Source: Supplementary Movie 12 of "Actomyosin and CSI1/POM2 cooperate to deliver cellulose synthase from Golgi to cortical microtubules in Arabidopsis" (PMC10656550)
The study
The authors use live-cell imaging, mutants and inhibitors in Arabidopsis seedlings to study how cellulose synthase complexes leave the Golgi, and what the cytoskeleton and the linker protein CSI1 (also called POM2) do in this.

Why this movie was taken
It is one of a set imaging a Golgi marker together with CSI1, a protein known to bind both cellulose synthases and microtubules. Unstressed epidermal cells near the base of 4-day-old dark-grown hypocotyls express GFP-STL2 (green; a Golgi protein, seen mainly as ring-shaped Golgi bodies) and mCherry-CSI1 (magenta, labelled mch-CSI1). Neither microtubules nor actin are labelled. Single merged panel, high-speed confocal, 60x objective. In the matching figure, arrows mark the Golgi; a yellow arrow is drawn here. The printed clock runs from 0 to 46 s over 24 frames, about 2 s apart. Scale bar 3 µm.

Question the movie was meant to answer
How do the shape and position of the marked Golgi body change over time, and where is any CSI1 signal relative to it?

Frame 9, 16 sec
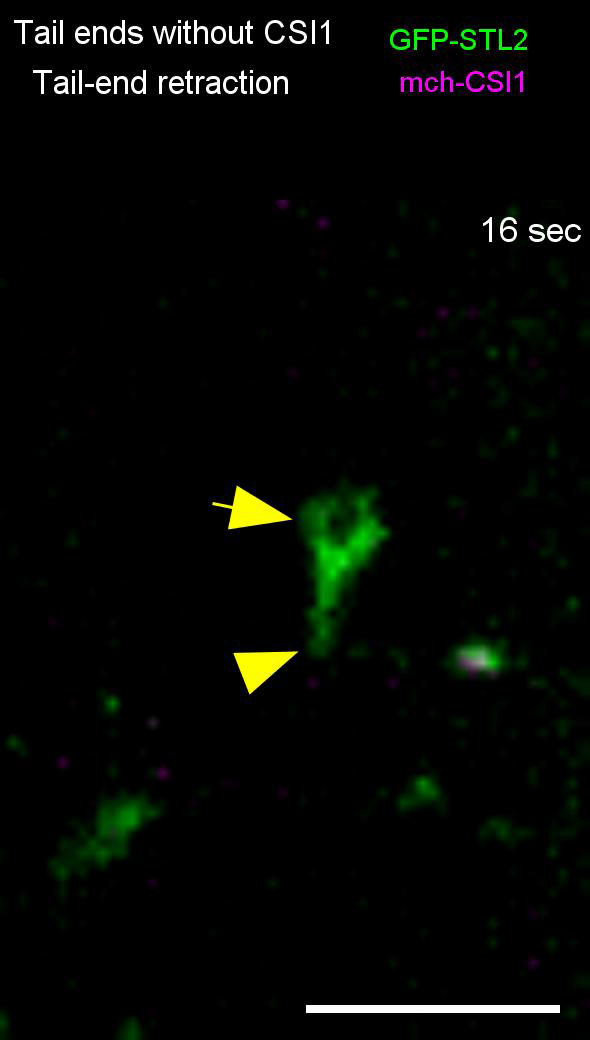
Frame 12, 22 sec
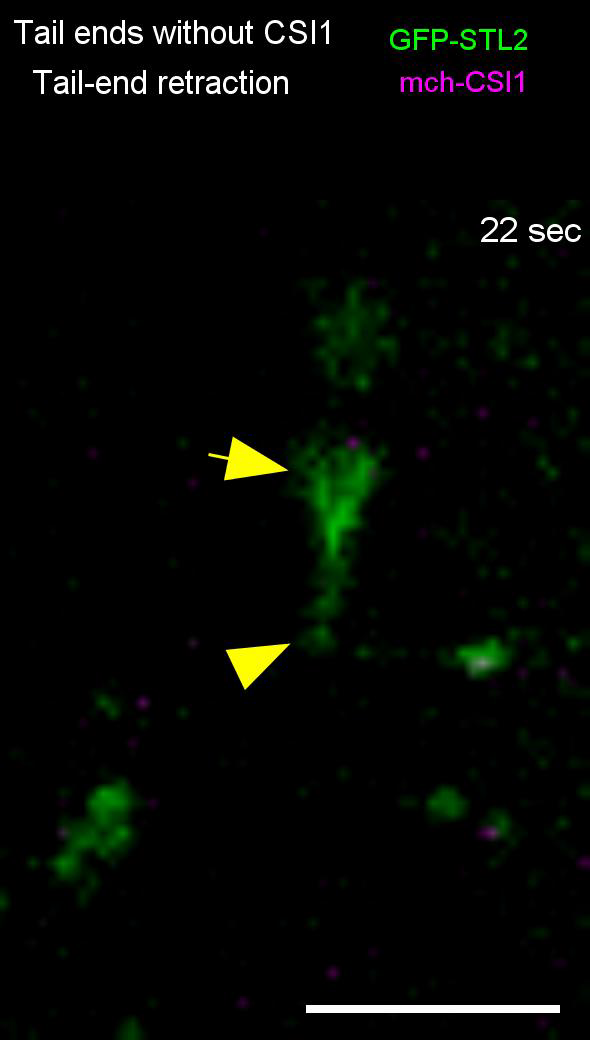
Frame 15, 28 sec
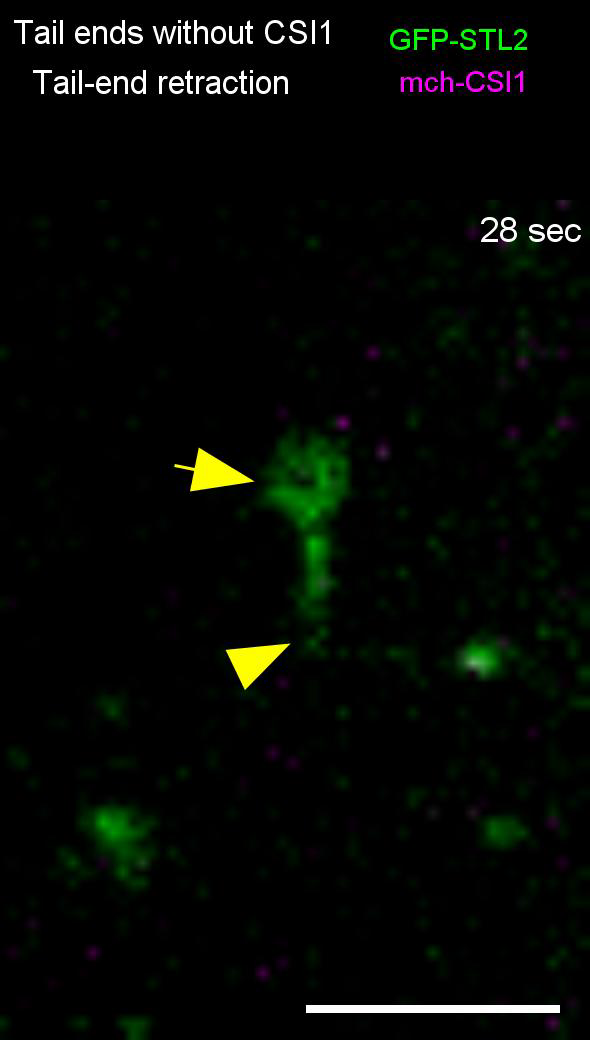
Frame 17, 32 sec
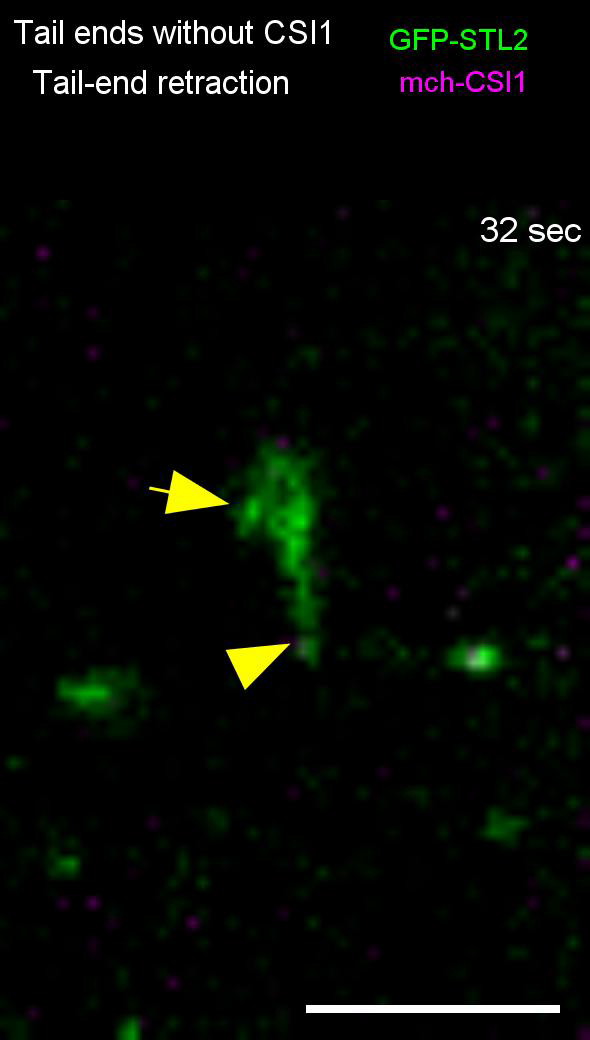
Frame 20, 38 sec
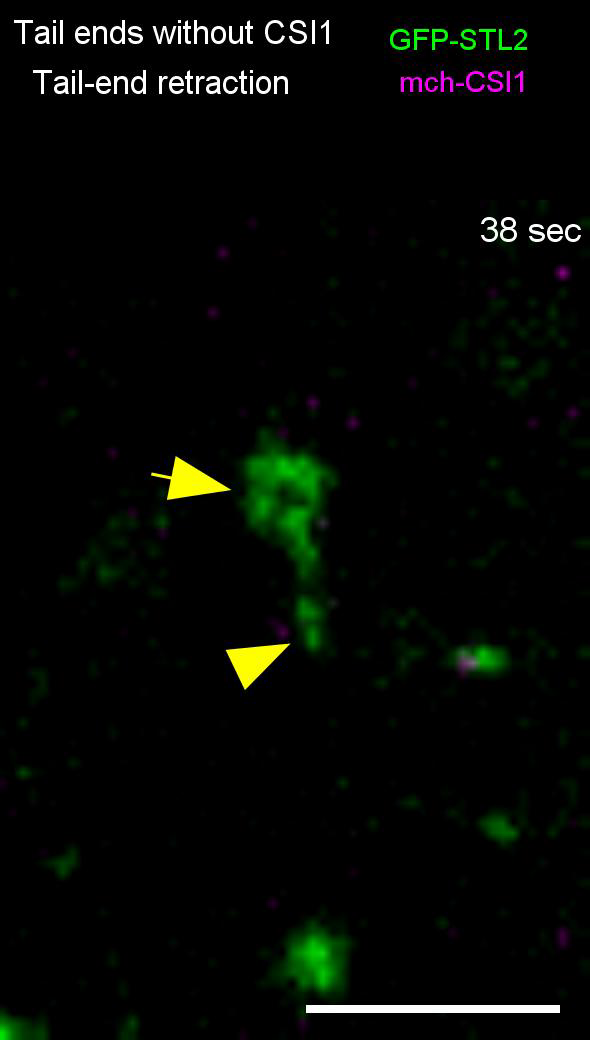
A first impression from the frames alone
A faint straight row of STL2 lines up the held tail end and the CSI1 punctum, at a steep angle to the tail, and is lost within one or two frames of tail release. Seen: faint STL2 beads recur on nearly the same line over many frames (clear at 22-28, 34 and 42 s). The line meets the tail end and the punctum, and the punctum is often elongated along it. The tail is pulled out roughly perpendicular to it. At 42 s beads remain although the tip has gone; from 44 s they are not visible. Inference: one cortical element, perhaps a microtubule, or a fine membrane strand may hold both the tail and the punctum, while the pull follows another track. Loss of the row and of the tail so close together raises the possibility that the shared support failed. This would be a physical layout in which a CSI1 site and a CSI1-free hold sit on the same line. Caveat: background also drops in the last two frames.

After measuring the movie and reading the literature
Faint spots line up beside a tethered Golgi
In one plant-cell movie (one event), two dim spots of a Golgi protein stay in line between the held end of a stretched Golgi tail and a nearby bright spot carrying a microtubule-linker protein; the line is real, but its fading when the tail lets go cannot be separated from flicker and a darkening image.

This is one event in one movie, and the tests that would settle its cause (a microtubule or membrane marker, raw data, several events aligned to release) cannot be run here.

A Golgi body puts out a tail whose end stays near one spot for about half a minute while the body moves away; the tail then lets go. About 2 µm to the side is a stationary STL2 compartment carrying CSI1. The first reader saw a faint STL2 row joining the two.

The row is there. It exceeds seven of seven control strips in 14 of 14 frames from 16 to 42 s, and none of about 26,400-26,900 comparable random segments scored as high. It is two dim, nearly static beads rather than a line, with an almost dark gap before the punctum. The tail meets it at roughly 75-90 degrees, and the punctum is elongated along it. It already shows at 10 s, after a second Golgi body that had covered the site and touched the punctum moved off. Ghosting is unlikely: the beads are absent when the punctum is brightest.

The loss is weak evidence. Beads are strong at 42 s, when the tip has left, and nearly absent at 44 and 46 s, though 44 s still just exceeds its controls. Displayed background falls in the same frames. With black levels matched, frames 5 and 7 look almost as empty, although the final pair remains the lowest.

The likeliest reading is ordinary: small STL2 compartments or remnants on a cortical microtubule, with the tail end on the same or a nearby one. The paper shows STL2 compartments on microtubules and tail ends held there while the Golgi is pulled along actin, and says CSI1-free ends may slide until they meet CSI1. Here that support is inference. Its failure is disfavoured, because the CSI1 punctum does not move as the row fades, whereas in Movie 1 an STL2 punctum follows a shrinking microtubule end. A membrane strand is possible, but the gap counts against it. CSI1 on the row is not established.

The row did not repeat: 0 of 5 other movies, including 0 of 10 lines in the only other STL2/CSI1 movie, several of them obscured by Golgi bodies. Fig. 4c prints this event without comment on the row. What is left as new is a small unreported detail that fits a known arrangement.

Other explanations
1) Remnants of the second Golgi body that occupied the site and touched the punctum at 0-6 s, with no mechanical relation to the tail: about 25%. For: timing and place. Against: frame 5 nearly empty, frame 6 not. 
2) Thin STL2 strand, or bent tail, joining tip and punctum, lost at release: about 15%. For: seen only between the two; as bright just after the tip leaves (19.0 at 42 s) as in frame 6; then the lowest pair. Against: discrete beads, near-dark gap before the punctum (3.4 vs 1.1-1.5), no visible retraction, loss not separable from display.
3) Shared microtubule depolymerises and frees the tail: about 5%. Against: stationary punctum; beads outlast the tip by one frame.
4) Imaging artefact (ghost, hot pixels, compression, camera row noise): about 5%. Against: beads do not flicker together (rho 0.14, p 0.6), are absent in frame 24 when the punctum is brightest (158), and wander. For: the row is nearly horizontal in the image.
For the LOSS alone, flicker plus lower displayed background is at least as likely as a real loss.

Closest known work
PMC10656550 (opened) is the nearest. Same: this very event, a microtubule-held tail pulled along another track, detachment then retraction, STL2 compartments on microtubules. Left as new: only the two-bead row between a CSI1-free tip and a CSI1 punctum, in 1 event.
PMC4906169, STELLO 2016 (opened passages): names small microtubule-associated CesA compartments, citing Gutierrez 2009 and Crowell 2009, seen only as references; no tails or rows in the passages returned.
PMC8745698 (abstract only): actin and myosin XI in tethering of CSC vesicles; no Golgi tail. Nothing closer in 7 searches.

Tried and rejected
Noise as the source of the row: rejected (the first null in a check had a brightness limit that the row itself just exceeded, 30.1 against 30, so it was repeated with higher limits). Optical ghost: beads do not scale with the punctum. CSI1 along the row: not established. Loss after black-level matching: single frames not distinct, pair lowest. Row versus background: rho 0.48, p 0.046 for frames 7-24; 0.33, p 0.22 for 7-22. Similar rows in Movie 11: 0 of 10 lines. The automatic tip trace in frames 5-9 picked the arrowhead edge and was not used. Not possible here: raw channels, microtubule or membrane marker, oryzalin, several events aligned to release.

